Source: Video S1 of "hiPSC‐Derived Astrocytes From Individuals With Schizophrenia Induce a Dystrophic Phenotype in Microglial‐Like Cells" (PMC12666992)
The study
The authors culture human astrocytes derived from induced pluripotent stem cells of people with schizophrenia and of neurotypical controls, with or without TNF-α, and test how medium conditioned by these astrocytes affects human induced microglial-like cells (iMGs), including their gene expression, migration and handling of synaptic material.

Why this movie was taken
It belongs to the setting up of the synaptic material assay, under basal conditions. The iMGs were made from blood mononuclear cells of one healthy male donor, using IL-34 and GM-CSF. Synaptoneurosomes (a synapse-enriched fraction isolated from human stem-cell-derived neurons) were labelled with the red dye CM-DiI and added to the iMGs. Bright field (grey) shows the cells; the red channel shows the CM-DiI label. Single panel, after a title card, with a clock at top left. Time-lapse from 0 to 24 h; the methods describe imaging every 2 h for this assay, but the movie's own interval is not stated. Scale bar 100 µm.

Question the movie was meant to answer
What happens over 24 h to the labelled synaptic material added to iMGs, and where does the red signal lie relative to the cells?

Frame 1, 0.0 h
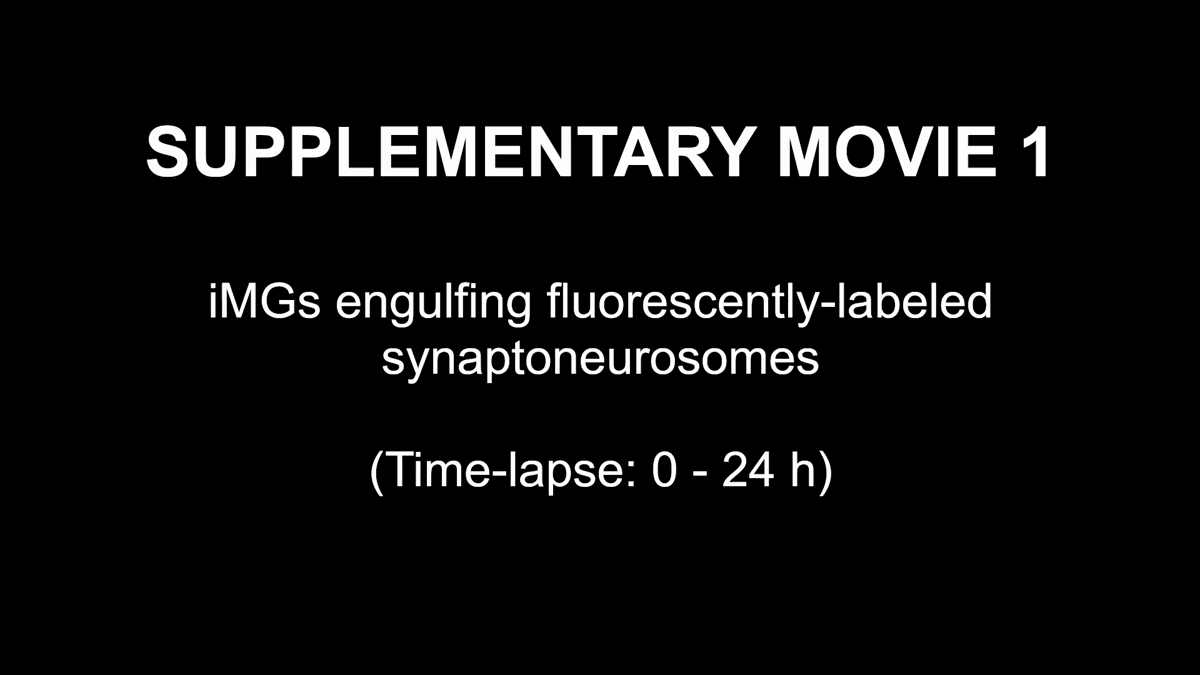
The system pairs a phagocyte with its prey. The iMGs are blood monocytes pushed toward a microglia-like state: IL-34 signals through the CSF1 receptor, which microglia need to survive, and GM-CSF supports survival and differentiation. The prey are synaptoneurosomes, pinched-off and resealed nerve terminals, often with postsynaptic membrane still attached. In other work, microglia recognise synaptic material through exposed phosphatidylserine and complement, using receptors such as CR3, TREM2 and MERTK. Actin then drives a membrane cup around the particle, and the resulting phagosome fuses with lysosomes that digest the cargo.

CM-DiI sits in the synaptoneurosome membranes, so it reports where that material goes. If iMGs take it up, scattered label should gather into puncta that stay inside cell bodies and travel with them. The dye is not known to switch on in acid, so label over a cell could be bound to its surface rather than internalised. Particles settling or clumping, or dye passing between membranes, could also redistribute it, and dye may outlast the digested proteins.

The state of the cells is not yet known, because this frame is only the title card. Its word "engulfing" is the authors' interpretation, which the coming frames must support.

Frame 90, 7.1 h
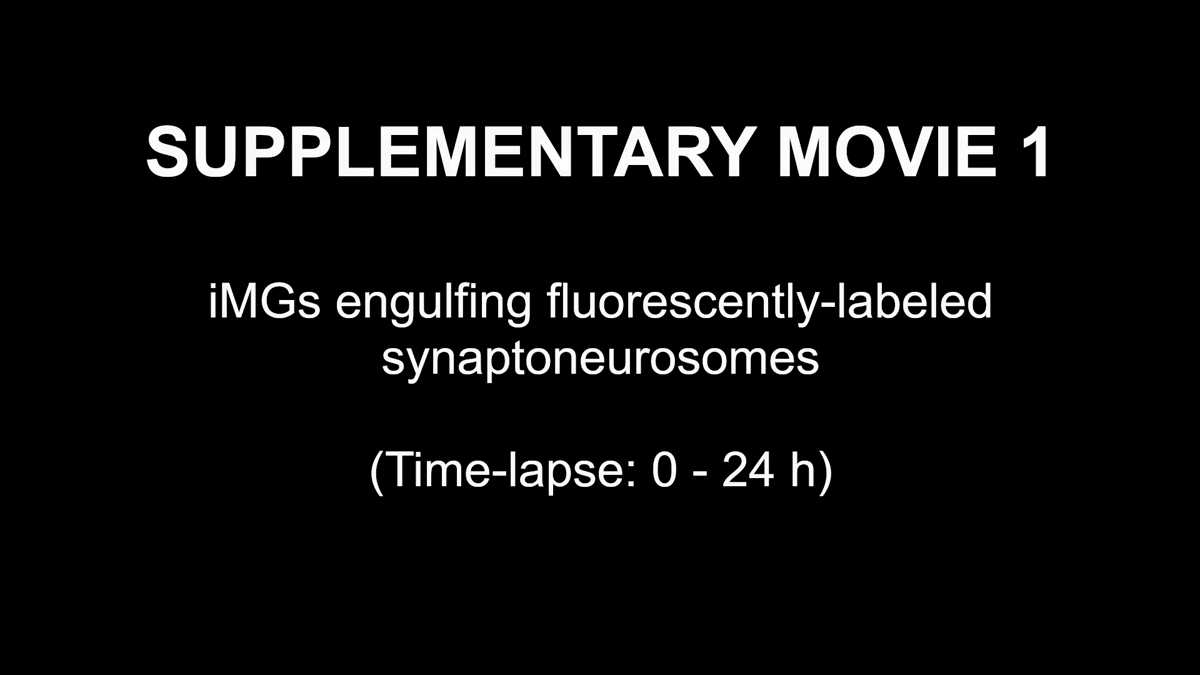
The iMGs and the labelled synaptoneurosomes have not yet been shown, so nothing can be said about contact, uptake or digestion. The title card is still up, and the 7.1 h label is worked out from the frame number, so it does not mean that seven hours of culture have passed. The movie's own clock has not appeared, and it should be trusted once it does.

The first frame with cells will matter as a baseline. Phagocytes in other work can bind and swallow small particles within minutes to an hour, so some CM-DiI may already lie on or in iMGs when imaging starts. Free, scattered label at that point would make later gathering into cells easier to read as uptake, whereas label already over cells would leave surface binding and early engulfment hard to tell apart.

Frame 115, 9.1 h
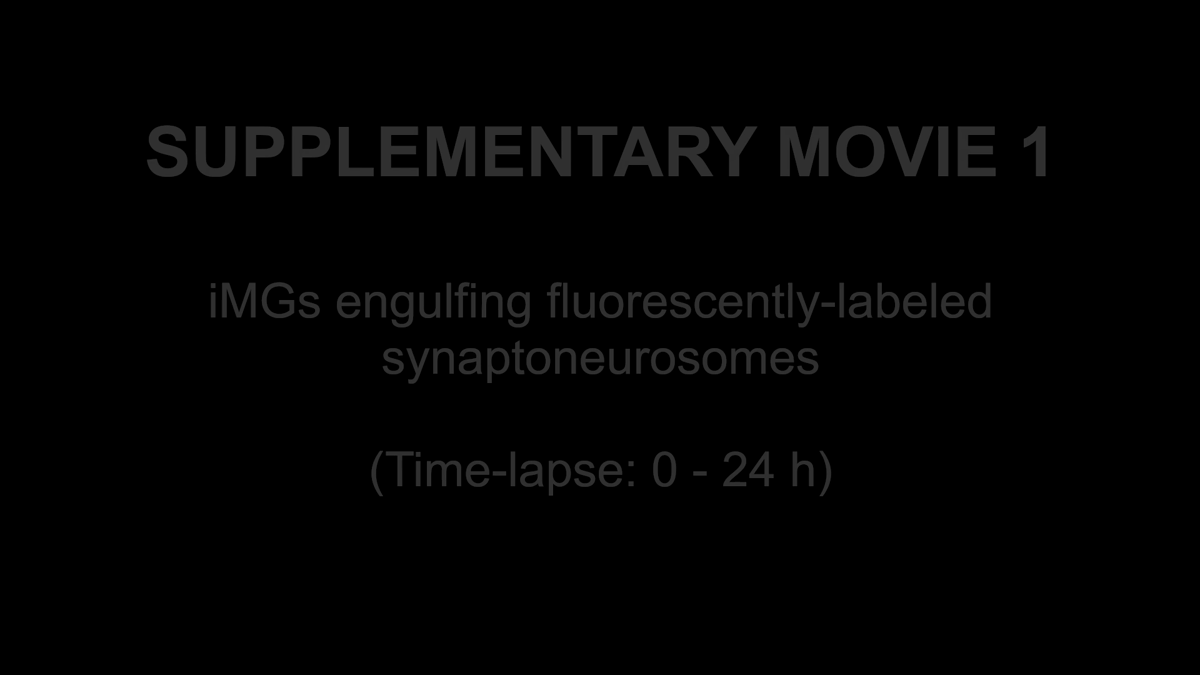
The iMGs and their synaptoneurosome prey are still out of view, so this interval says nothing about binding, uptake or digestion. Only the title card has faded, and that dimming is an edit, not loss of CM-DiI signal. The 9.1 h label again does not measure time in culture.

One point will help once cells appear. With imaging perhaps every 2 h, as the methods describe, a single engulfment would probably fall between frames, because in other work cup closure takes minutes. The movie would then show the running balance in each iMG: label gained by capture, minus label lost by breakdown, dye leakage or release. A steady rise in cell-associated CM-DiI would mean that gain outpaces loss, while a plateau could mean either that the free prey has run out or that the two are in balance. Neither would by itself show that the material is inside lysosomes.

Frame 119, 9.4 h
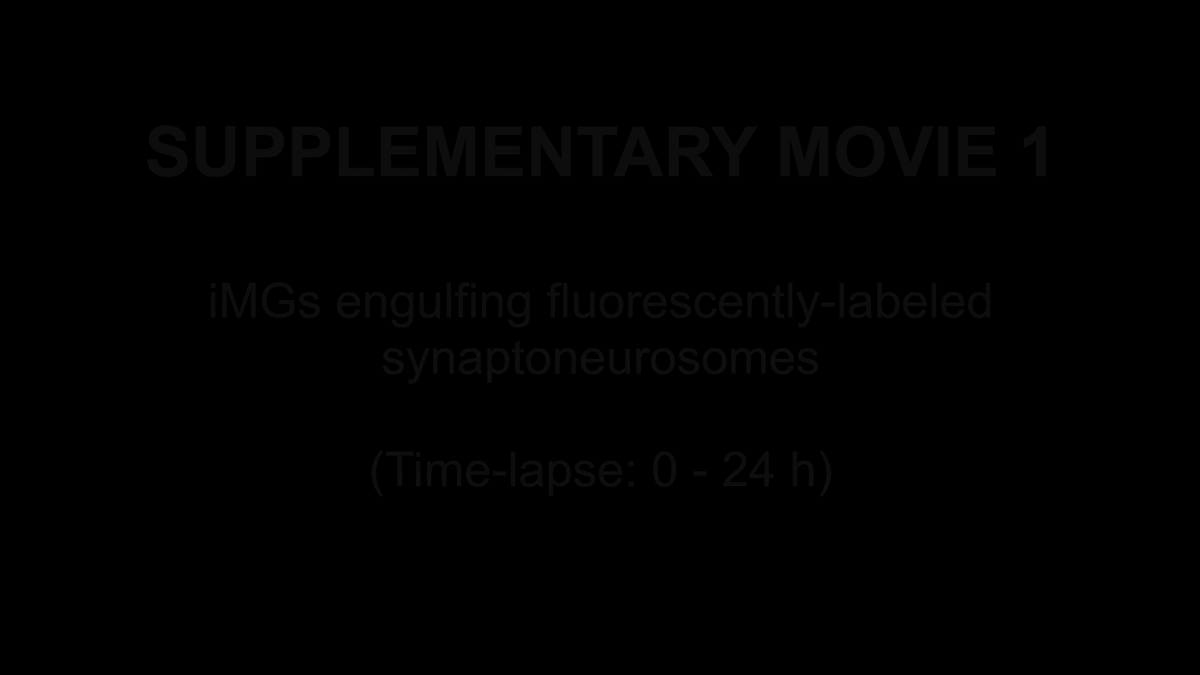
The iMGs and synaptoneurosomes remain unseen, so this interval adds no evidence about binding, uptake or digestion. Only the title card has faded further, almost to black, and neither that dimming nor the 9.4 h label says anything about the culture. The starting state of the cells, and how much CM-DiI is already on or in them, is still unknown.

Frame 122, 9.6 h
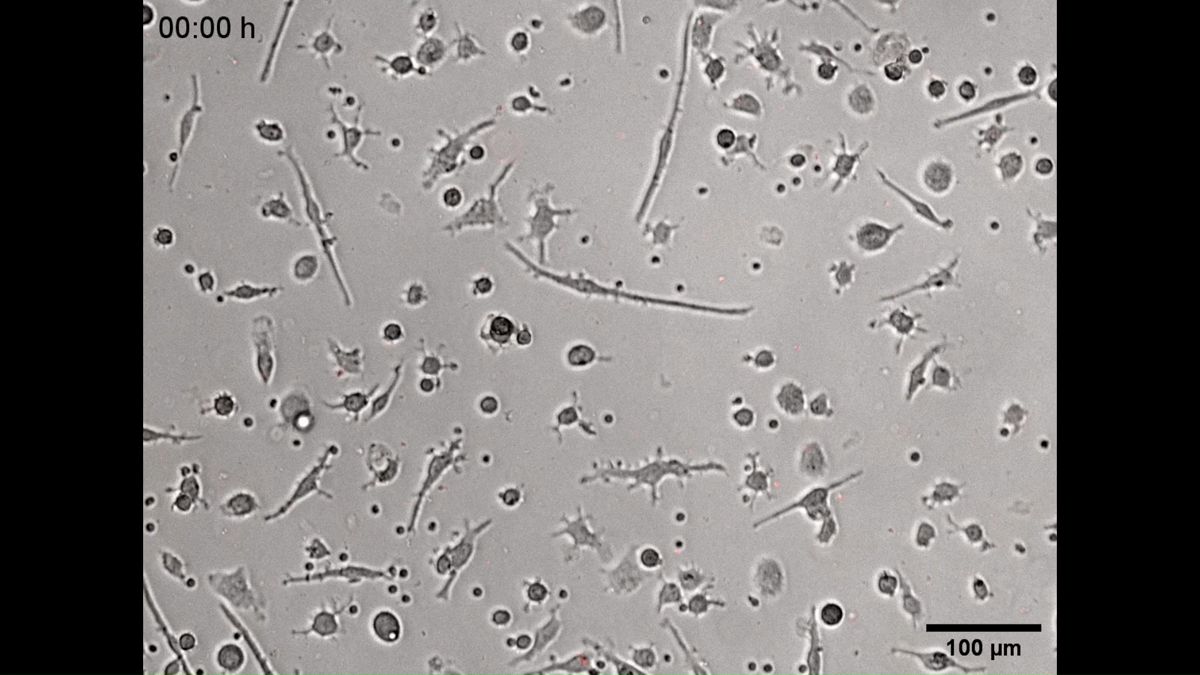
At the movie's own 00:00 h, the iMGs are attached and shaped for searching, but most carry no visible CM-DiI. Some are bipolar, the longest about 230 µm; others have short radiating processes, and others are rounded or spread flat. This mix is typical of monocyte-derived microglia-like cells in other work, and it probably reflects differences in adhesion, polarity and maturation, with actin and microtubules supporting the processes.

The synaptoneurosomes appear as sparse, faint specks, many in the open spaces between cells. A few lie on or beside cells, the brightest within a crowded group at the lower edge, so some contact may already have begun, though bound and swallowed material look alike here. Single particles, about a micrometre or less, may be too dim to detect, and others may still be suspended above focus. Later gain could therefore include settling as well as capture.

Small, dark, unlabelled spheres, about 5–7 µm across and so smaller than the iMG bodies, are scattered among them in large numbers. They are probably leftover blood cells or apoptotic fragments from the mononuclear cell preparation, and they could compete as prey.

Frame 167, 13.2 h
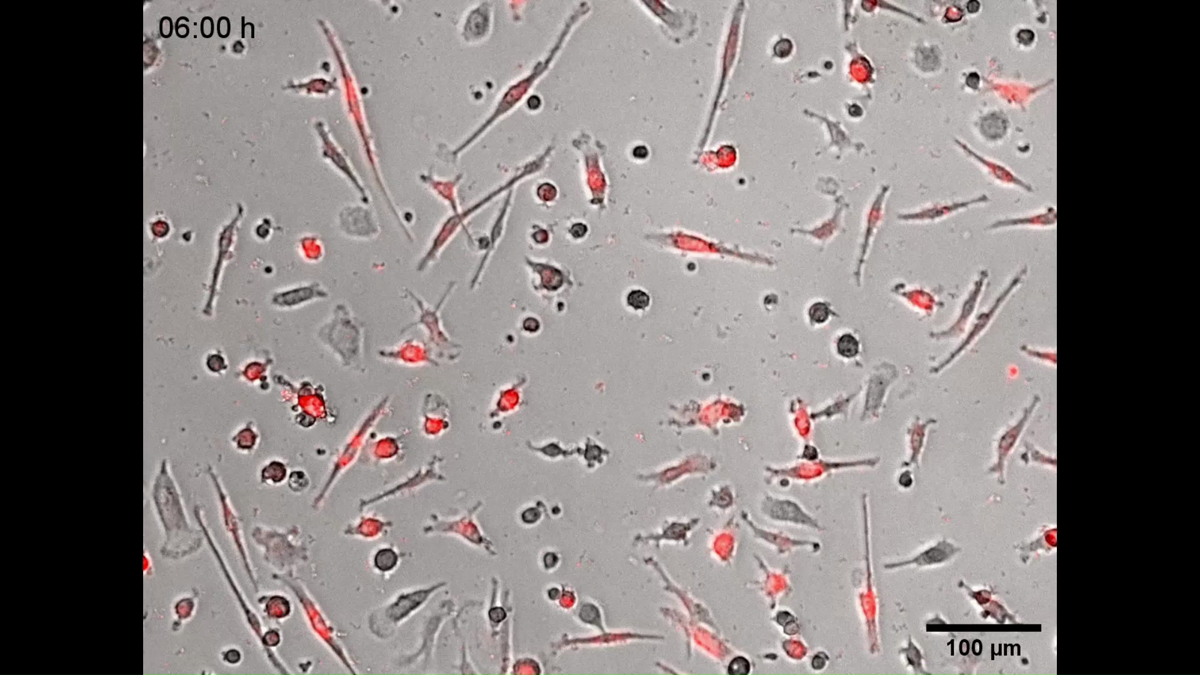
By 06:00 h on the movie's clock, many iMGs have become loaded with synaptoneurosome label, so capture is clearly outpacing loss. At 02:00 h CM-DiI is faint and patchy over cell bodies and a few processes; by 04:00 h it fills the middle of many cells, and it brightens again by 06:00 h. Concentration in cell bodies, while the spaces between cells hold only faint specks, fits engulfment followed by transport of phagosomes along microtubules toward the nucleus. Settling alone would not favour cells this way, though dye passing into cell membranes could add to the diffuse glow, and surface-bound label cannot be excluded.

Loading is uneven: bipolar, rounded and branched iMGs all carry label, whereas several flat, pale cells stay nearly blank, perhaps because they are less phagocytic or less healthy. The iMGs also move and remodel; a long bipolar cell near the centre apparently shortens by about half as its body fills.

The small dark spheres fall by about half between 02:00 and 06:00 h, mostly by 04:00 h, and those left are mainly unlabelled. The iMGs may be clearing them as a second prey, since some sit on cell surfaces, but no sphere is seen being swallowed, and they could equally detach or float away.

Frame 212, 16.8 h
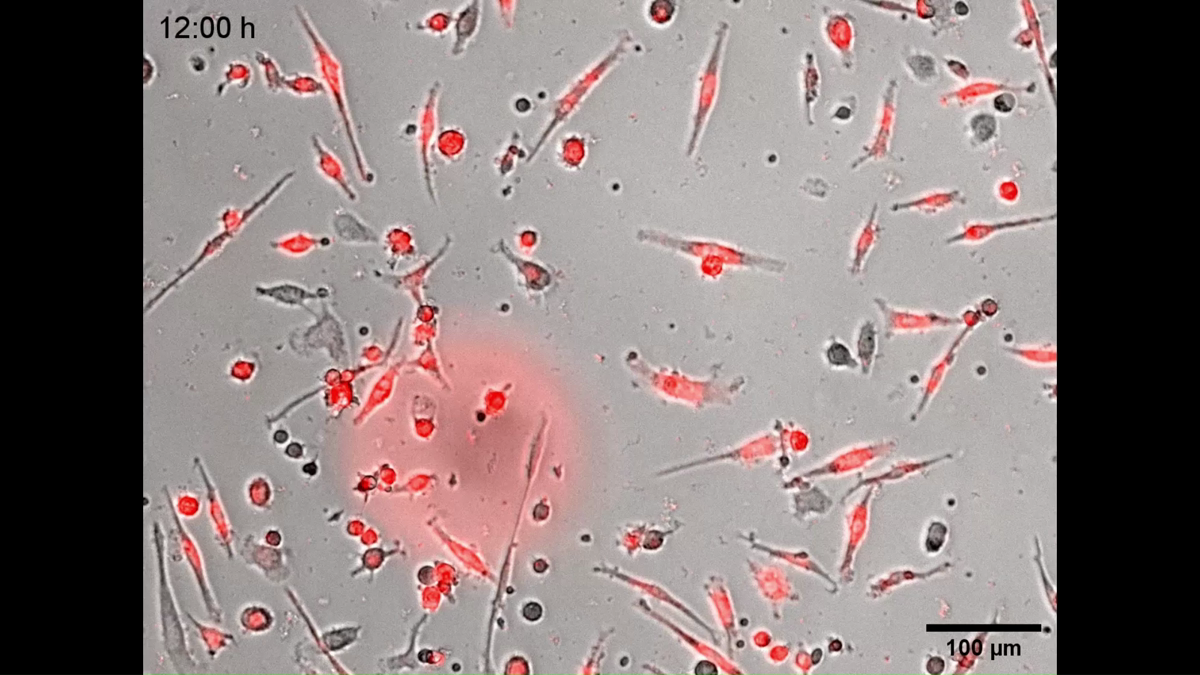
Cell-associated CM-DiI more than doubles from 06:00 to 12:00 h, so the iMGs are still gaining synaptic material or its dye faster than they lose it. Bipolar cells that were only faintly labelled at 06:00 h now glow through their bodies, some into their processes. Tightly packed phagosomes and lysosomes could produce this smooth signal, as could dye spreading into other membranes, so brightness need not measure intact synaptic cargo.

Loaded cells remain motile: one long bipolar iMG draws in from about 180 µm at 06:00 h to about 100 µm at 08:00 h, while a loaded and a nearly blank cell lying end to end at 08:00 h have parted by 10:00 h. Bright rounded cells gather into clusters that form and break up, and one lies against the central bipolar iMG from 10:00 h. Such contacts could reflect adhesion, uptake of dying labelled cells, or dye transfer. Some rounded cells are strongly labelled, so rounding alone does not mean inactivity, while several flat, pale cells remain nearly blank.

The broad halo at 12:00 h is probably labelled material floating out of focus, not dye released by cells.

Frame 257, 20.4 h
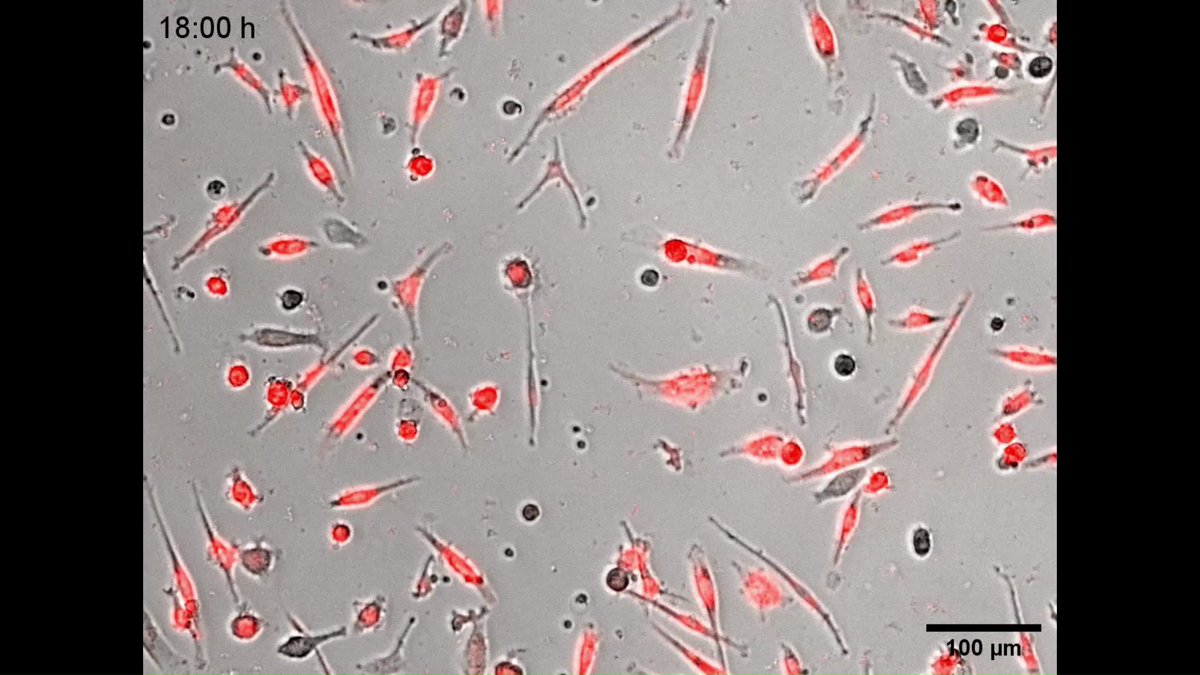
The iMGs go on holding, and modestly adding to, their synaptoneurosome label up to 18:00 h; label across the field grows by about a fifth, much less than it did in the previous six hours. Gain is probably nearing balance with digestion and dye loss, or accessible prey is running low, since the open spaces hold only faint specks. Small refractile spots within some bright bodies may be vacuoles, but they shine in bright field and saturate the overlay, so they do not show whether label is absent there.

Contact alone does not seem to spread CM-DiI quickly. A pale, unlabelled body stays against a bright rounded cell throughout, and other pale iMGs stay dark beside loaded ones, so uneven loading more probably reflects each cell's own uptake. The central bipolar iMG keeps its span of about 130 µm, while its bright rounded companion moves from its flank to lie over one end of its body by 18:00 h. Another loaded spindle apparently rounds up by 16:00 h, where two bright round bodies take its place, and one of them has drawn out again by 18:00 h, so rounding can be reversible.

The halo is gone by 14:00 h, and a fibre carrying labelled cells or debris passes through at 16:00 h, supporting floating material as the halo's source.

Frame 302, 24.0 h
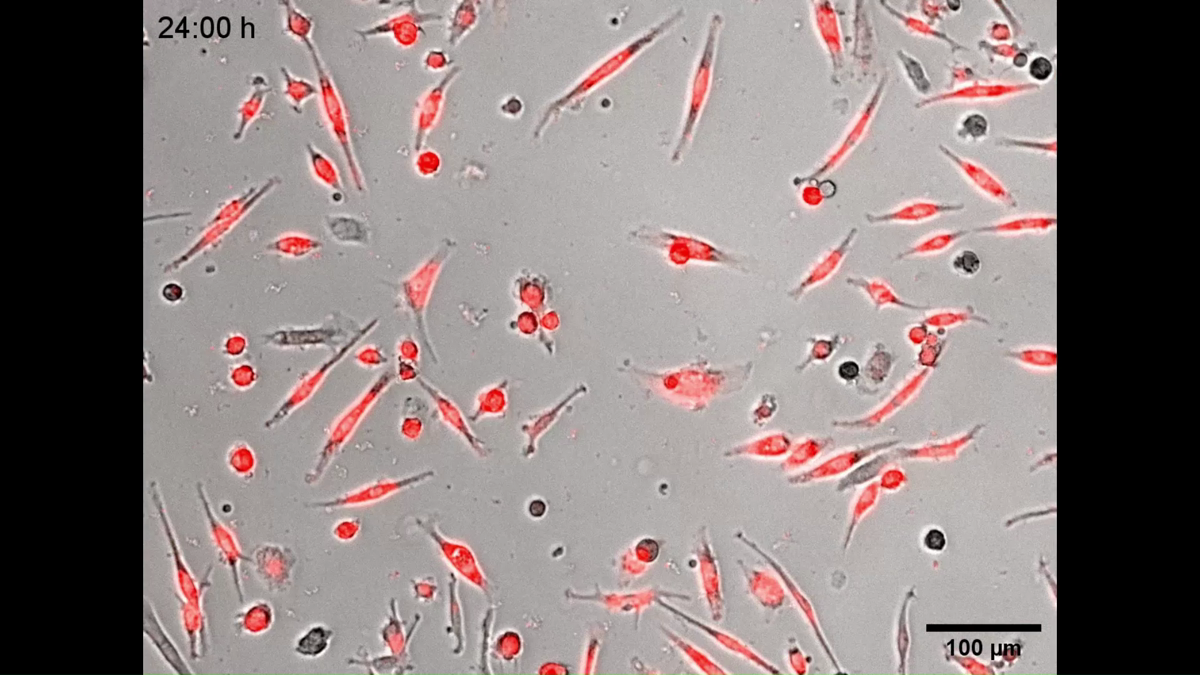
The iMGs end the movie near a plateau: most hold CM-DiI in their bodies, and label across the field rises by less than a tenth from 18:00 to 24:00 h, with individual cells going either way. The brightest cells are clipped in the display, so some late gain could be hidden. The paler look at 20:00 h reverses by 22:00 h and is probably softer focus, not dye loss. Faint specks and clumps remain between cells, so free prey is sparse but perhaps not exhausted. Balanced uptake and loss, or slow clearance of a persistent dye, would both fit.

Loaded iMGs stay active. The central bipolar iMG shortens from about 130 to about 105 µm by 24:00 h and keeps its bright companion, now over its body. A bright round cell that sat against a spindle draws out into an elongated shape between 20:00 and 22:00 h and remains so at 24:00 h, so at least some of these rounded companions are living, motile cells. A weakly labelled cell apparently migrates about 200 µm without brightening, so travel alone does not ensure loading.

Sharp pale spots inside one bright bipolar body are probably refractile vacuoles; they saturate the overlay, so they say nothing about where its label lies. Several pale cells stay blank beside loaded neighbours. The movie supports uptake, but cannot show lysosomal delivery or digestion.

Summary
The iMGs, monocyte-derived phagocytes, captured synaptic membranes and held the label for the rest of the day. In other work, such cells bind synaptic debris through surface receptors, enclose it with actin and send it to lysosomes; none of these steps is resolved here. On the movie's clock, the attached iMGs carried almost no CM-DiI at 00:00 h, and synaptoneurosomes were faint specks, many between cells. Label appeared over cell bodies by 02:00 h, filled many of them by 04:00–06:00 h, and more than doubled again by 12:00 h. It grew by about a fifth to 18:00 h and by less than a tenth from then to 24:00 h, although the brightest cells are clipped in the display and could hide some late gain. Uptake may have come into balance with digestion and dye loss, or accessible prey may have run low while a durable dye persisted. Loaded cells went on lengthening, shortening, rounding up and touching neighbours, so loading did not stop their motility. A few pale cells stayed nearly blank throughout.

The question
The movie answers this partly. It shows clearly that CM-DiI goes from sparse specks at 00:00 h to signal concentrated in most iMGs by 12:00 h, and that it remains there at 24:00 h. The label lies mainly over the bodies of spindle-shaped and rounded cells, weaker in processes, with only faint material between cells. Engulfment is the best reading, because signal gathers in cell bodies, stays with them as they change shape, and leaves pale neighbours dark. However, widefield images cannot exclude some surface binding or dye transfer; the pale spots inside some bright bodies are refractile and saturated, so they do not settle it; and no frame shows lysosomal delivery or digestion. There is no control with uptake blocked.

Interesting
1. The iMG population becomes more uniform: many cells with short radiating processes at 00:00 h give way to mostly smooth spindles by 12:00 h. Cargo could drive this, or time in culture could. I am fairly sure of the change, not its cause. Tracking cells with and without synaptoneurosomes would test it.

2. Small, dark, unlabelled spheres, about 5–7 µm across, fall by about half between 02:00 and 04:00 h, just as loading takes off, and are scarce by 24:00 h. The iMGs may clear dying cells or leftover blood cells as well as synaptic material, or the spheres may detach, or pick up label. The drop is clear; clearance is a guess. Staining for annexin V, with a separate dye on dead cells, would follow their fate.

3. Bright rounded cells stay against spindle-shaped iMGs, one beside or over the central cell from 10:00 to 24:00 h. They could be dying loaded cells being eaten, or living partners; at least one draws out into an elongated cell between 20:00 and 22:00 h, which favours living cells in that case. Contact is likely, its meaning uncertain. Confocal imaging with membrane and viability dyes would separate these.

